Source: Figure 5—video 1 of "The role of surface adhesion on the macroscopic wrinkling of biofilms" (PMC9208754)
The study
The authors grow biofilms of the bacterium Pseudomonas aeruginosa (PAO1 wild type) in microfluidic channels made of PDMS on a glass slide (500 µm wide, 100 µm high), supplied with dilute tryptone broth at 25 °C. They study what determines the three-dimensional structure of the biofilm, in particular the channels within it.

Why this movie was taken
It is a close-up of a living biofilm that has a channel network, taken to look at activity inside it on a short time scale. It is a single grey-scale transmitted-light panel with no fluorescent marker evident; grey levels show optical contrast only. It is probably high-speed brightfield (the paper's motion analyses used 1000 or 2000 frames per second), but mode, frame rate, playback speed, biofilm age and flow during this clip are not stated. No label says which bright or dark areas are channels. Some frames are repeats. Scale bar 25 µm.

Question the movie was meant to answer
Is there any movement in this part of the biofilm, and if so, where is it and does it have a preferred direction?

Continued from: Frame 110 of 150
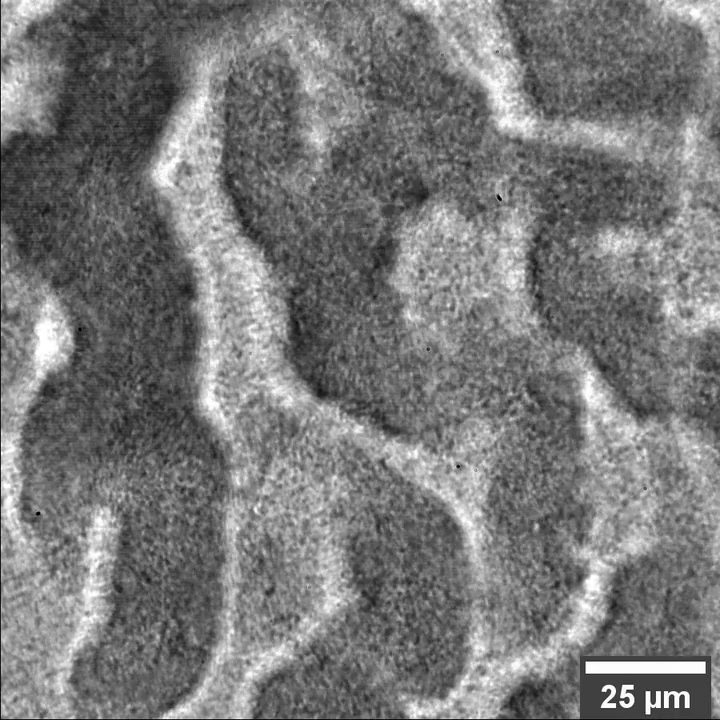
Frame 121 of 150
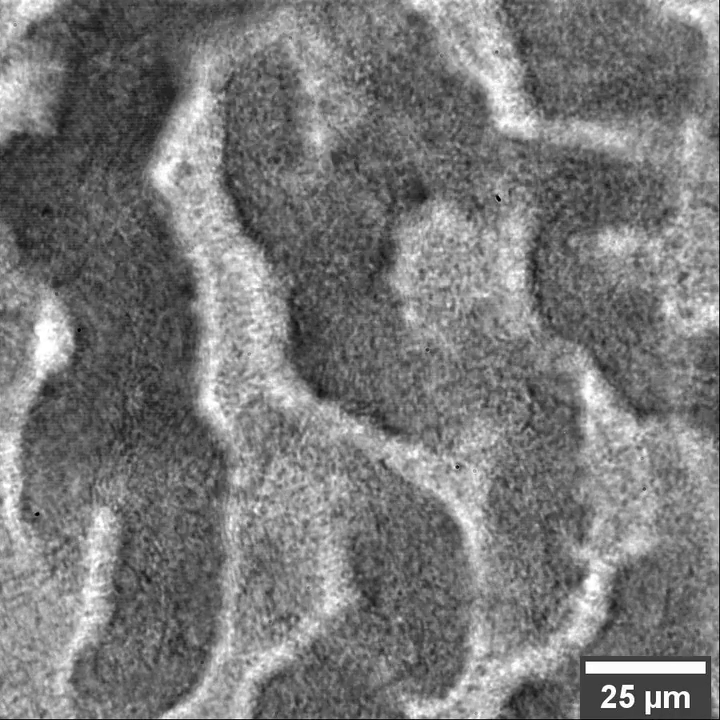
The biofilm's folds still hold their place, and the domain between the long branching band and the island keeps its undirected turnover. A thin, pale, slanted streak appears beside the dark patch above the island, and in the next distinct image it is longer, about 7–8 µm, and reaches closer to the patch along the same line. It is almost gone after that. Because the later streak overlaps the earlier one and is long for one cell, grain or several cells briefly lining up along a fixed line explain it better than one travelling bacterium. A swimmer is not excluded, but two sightings cannot show it.

On the island's flank, a short dark streak later slants out from the lower end of the margin into the domain, then loses contrast. Cells crossing or loosely attached at that border, or a focus change along its edge, could explain it.

The surrounding grain does not shift with either streak, so local rearrangement fits better than flow, and swimming remains unproven.

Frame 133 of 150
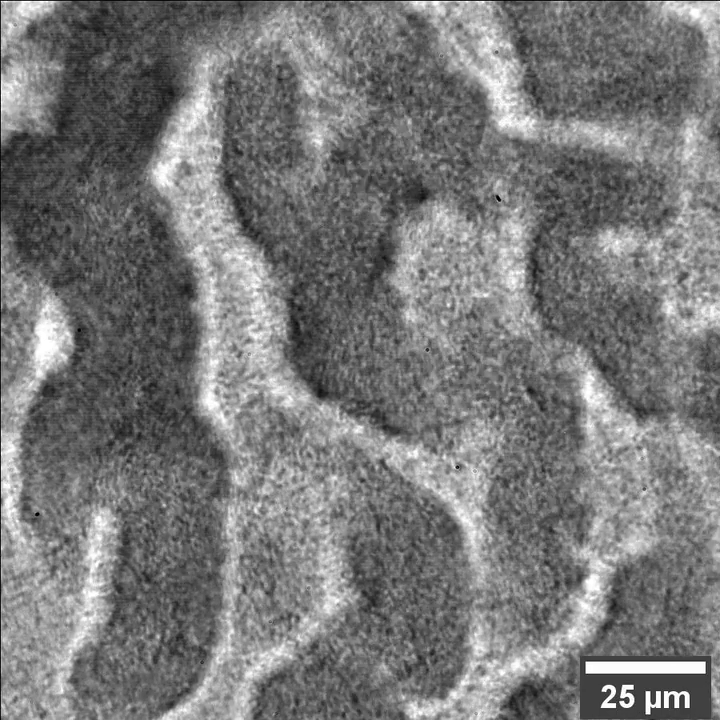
The biofilm shows no new activity here: its matrix-held folds stay put while the cell-scale grain between them is replaced without being carried anywhere. In the domain between the long branching band and the island, short pale streaks come and go at mixed angles, and none advances along its own axis. The earlier pale streak therefore gains no support as a swimmer, and chance alignment of the grain or separate cells explains it equally well.

The dark patch above the island and the margin on its flank vary in darkness but keep their places. The margin ends with a short slanting tail again, which favours a recurring feature of this border, with cells or focus altering its contrast, over a one-off crossing.

The slanted dark mark near the upper end of the right-hand domain is present throughout and varies only in sharpness and length. An anchored object, such as a crease or attached cells, fits better than a swimmer. Steady flow remains unsupported and swimming unproven.

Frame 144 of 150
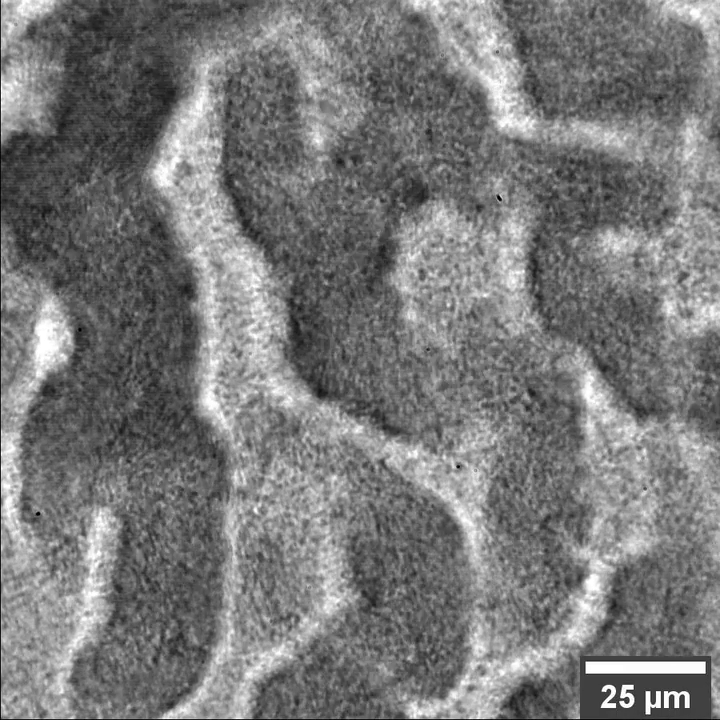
The biofilm remains in the same state, and what changes again is contrast at sites that keep their place. Below the short upper band, dark flecks about 1–2 µm across come and go and are distinct again by the end, at the site where similar flecks had lost contrast by frame 90. Loosely held cells or a fixed irregularity, with mobile cells or focus altering its contrast, fit this better than flecks that disperse, although newly arrived cells could look the same.

On the island's flank, the dark margin lengthens toward the patch above, which ends broader and rounder. This resembles the lengthening seen shortly before frame 39, so it is a recurring change at this border, not a new event.

The long branching band keeps its dark-centred ring and nearby rungs, while the neighbouring domain's grain is replaced without a shared heading. Confined, undirected motion remains the best reading, with steady flow unsupported and swimming unproven.

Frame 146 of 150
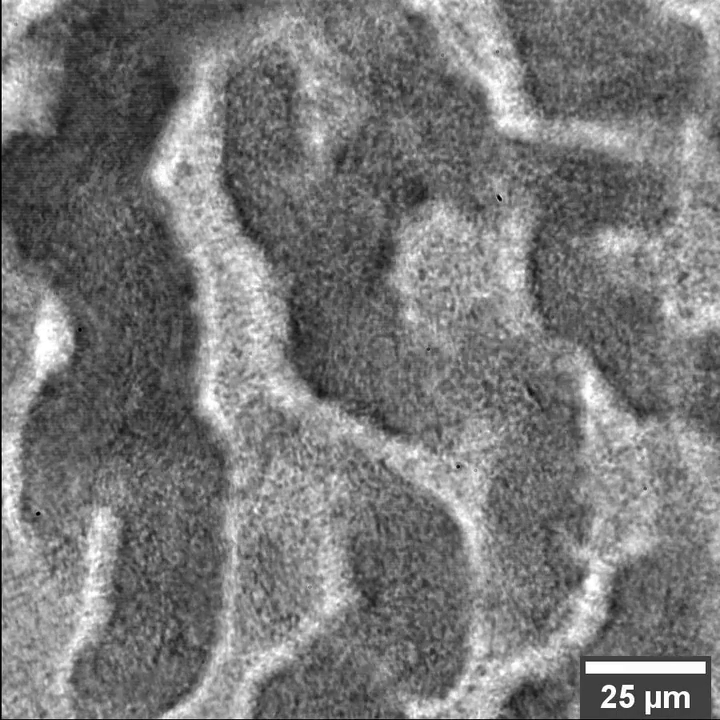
The clearest change is at the slanted mark near the upper end of the right-hand domain, which sharpens within two frames. At first only its upper part stands out as a dark spot; then fine, parallel light and dark stripes appear, and it ends as one dark line about 6–7 µm long. Nothing approaches from elsewhere, and the mark was already there before, so it is an anchored object whose contrast changes. At this length a small crease or cells lying end to end fit better than a single tethered cell, and mobile cells passing over it or a small change of focus could vary its sharpness.

Below the short upper band, the dark flecks give way to a short slanted streak at the same site, again without travel. Elsewhere, the matrix-held folds stay put, and the grain beyond the still strip beside the long branching band shows no shared heading. Steady flow remains unsupported and swimming unproven.

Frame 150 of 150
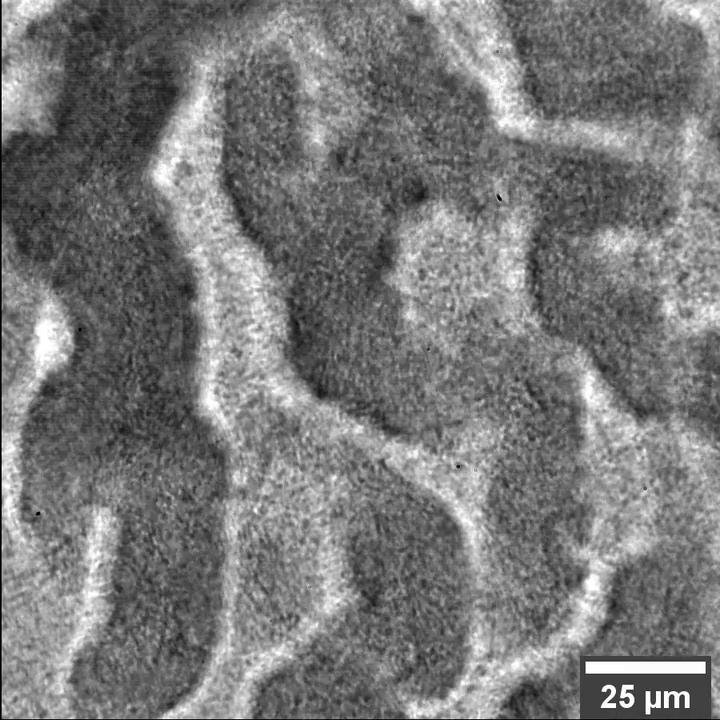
The biofilm ends the clip as it began, with folds that hold still and cell-scale contents that change without net transport. The slanted mark, which lies in the domain between the long band's lower branch and the right-hand band, loses some contrast after it sharpened but is still there in the last frame. It has kept its place since the first frame, so it is anchored, probably a crease or attached cells at the edge of the moving zone.

Below the short upper band, the slanted streak breaks into one or two small spots at the same site. The island's dark margin and the patch above it also stay put.

Overall, movement is present in about half of this view, in zones that join into a network winding around still patches, and it has no preferred direction. That argues against steady flow through this part. The moving zones are probably fluid-filled spaces where cells are free, and the still patches matrix-held biofilm, although depth is not shown. Confined swimming and Brownian jostling would both explain the motion; noise would not, because it would not stop at the same borders throughout.

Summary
*Pseudomonas* cells hold this biofilm together with secreted matrix. Growth under confinement can buckle such a film, and the branching bands and domains are probably folds already formed that way; the paper's companion time-lapse shows such a network developing from a flat biofilm over 15 hours. No fold forms or shifts from frame 1 to 150, as expected if the clip is far shorter than growth. The frame interval is unknown, so I give frame numbers, not times.

Inside this framework, cell-sized grain is replaced over about half of the view. The moving zones join into a network, mostly about 10–25 µm wide, that winds around still patches, and it stays in the same places from start to end. Frame to frame, the grain there changes about four times as strongly as in the patches. Some features persist beside or within the moving network: the slanted mark in the right-hand domain is present from frame 1 to 150 and only varies in sharpness, and the island's dark margin lengthens near frames 36 and 144 without leaving its border.

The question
Yes, there is movement. It lies in most of the domain between the long branching band and the island, the right-hand domain with the slanted mark, the upper end of the long band and the pocket beside it, the dark domain inside the fork, and the part of the outer domain nearest the long band's bend and the paler patch. The long band below its bend, a dark strip along it, most of the island's interior, the right-hand band and the outermost domain edge are nearly still. Camera noise does not explain this, because equally bright and equally dark regions differ in motion.

I found no preferred direction. Averaged over the clip, the grain in each moving zone I tested shifts by about 0.01 µm per frame or less, while half or more of its pattern is still recognisable one frame later. Steady flow would have displaced that pattern, and very fast flow would have erased it. A small fast-moving minority of cells could still be missed. Swimming and Brownian jostling are not separated. The moving network is probably the fluid-filled channel space, but the movie does not show depth.

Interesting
First, motion does not follow brightness. It crosses the long band near its upper end and at its narrow limb, and beside the lower band it starts only 3–15 µm into the dark domain. The bright bands may therefore be refraction at fold edges, with free cells in spaces that extend beyond or beneath them. In *P. aeruginosa* microcolonies, swimming cells occupy a central cavity with little Psl matrix, inside a wall of immobile cells (PMC2654510); a similar split could apply here. Confidence is moderate. Confocal imaging of labelled cells and Psl would test it.

Second, the motion is confined and undirected, so it could be active or passive. Confidence that it is cellular is moderate to high; that it is swimming is low. Paralysed-flagellum (*motAB motCD*) and chemically fixed biofilms, filmed at a known frame rate, would separate the two.

Third, the slanted mark, about 6–8 µm long, stays anchored at the edge of a moving zone. It could be a crease or cells end to end, with mobile cells or focus changing its contrast. Confidence is low to moderate. Tracking sparse GFP-labelled cells in three dimensions would help.

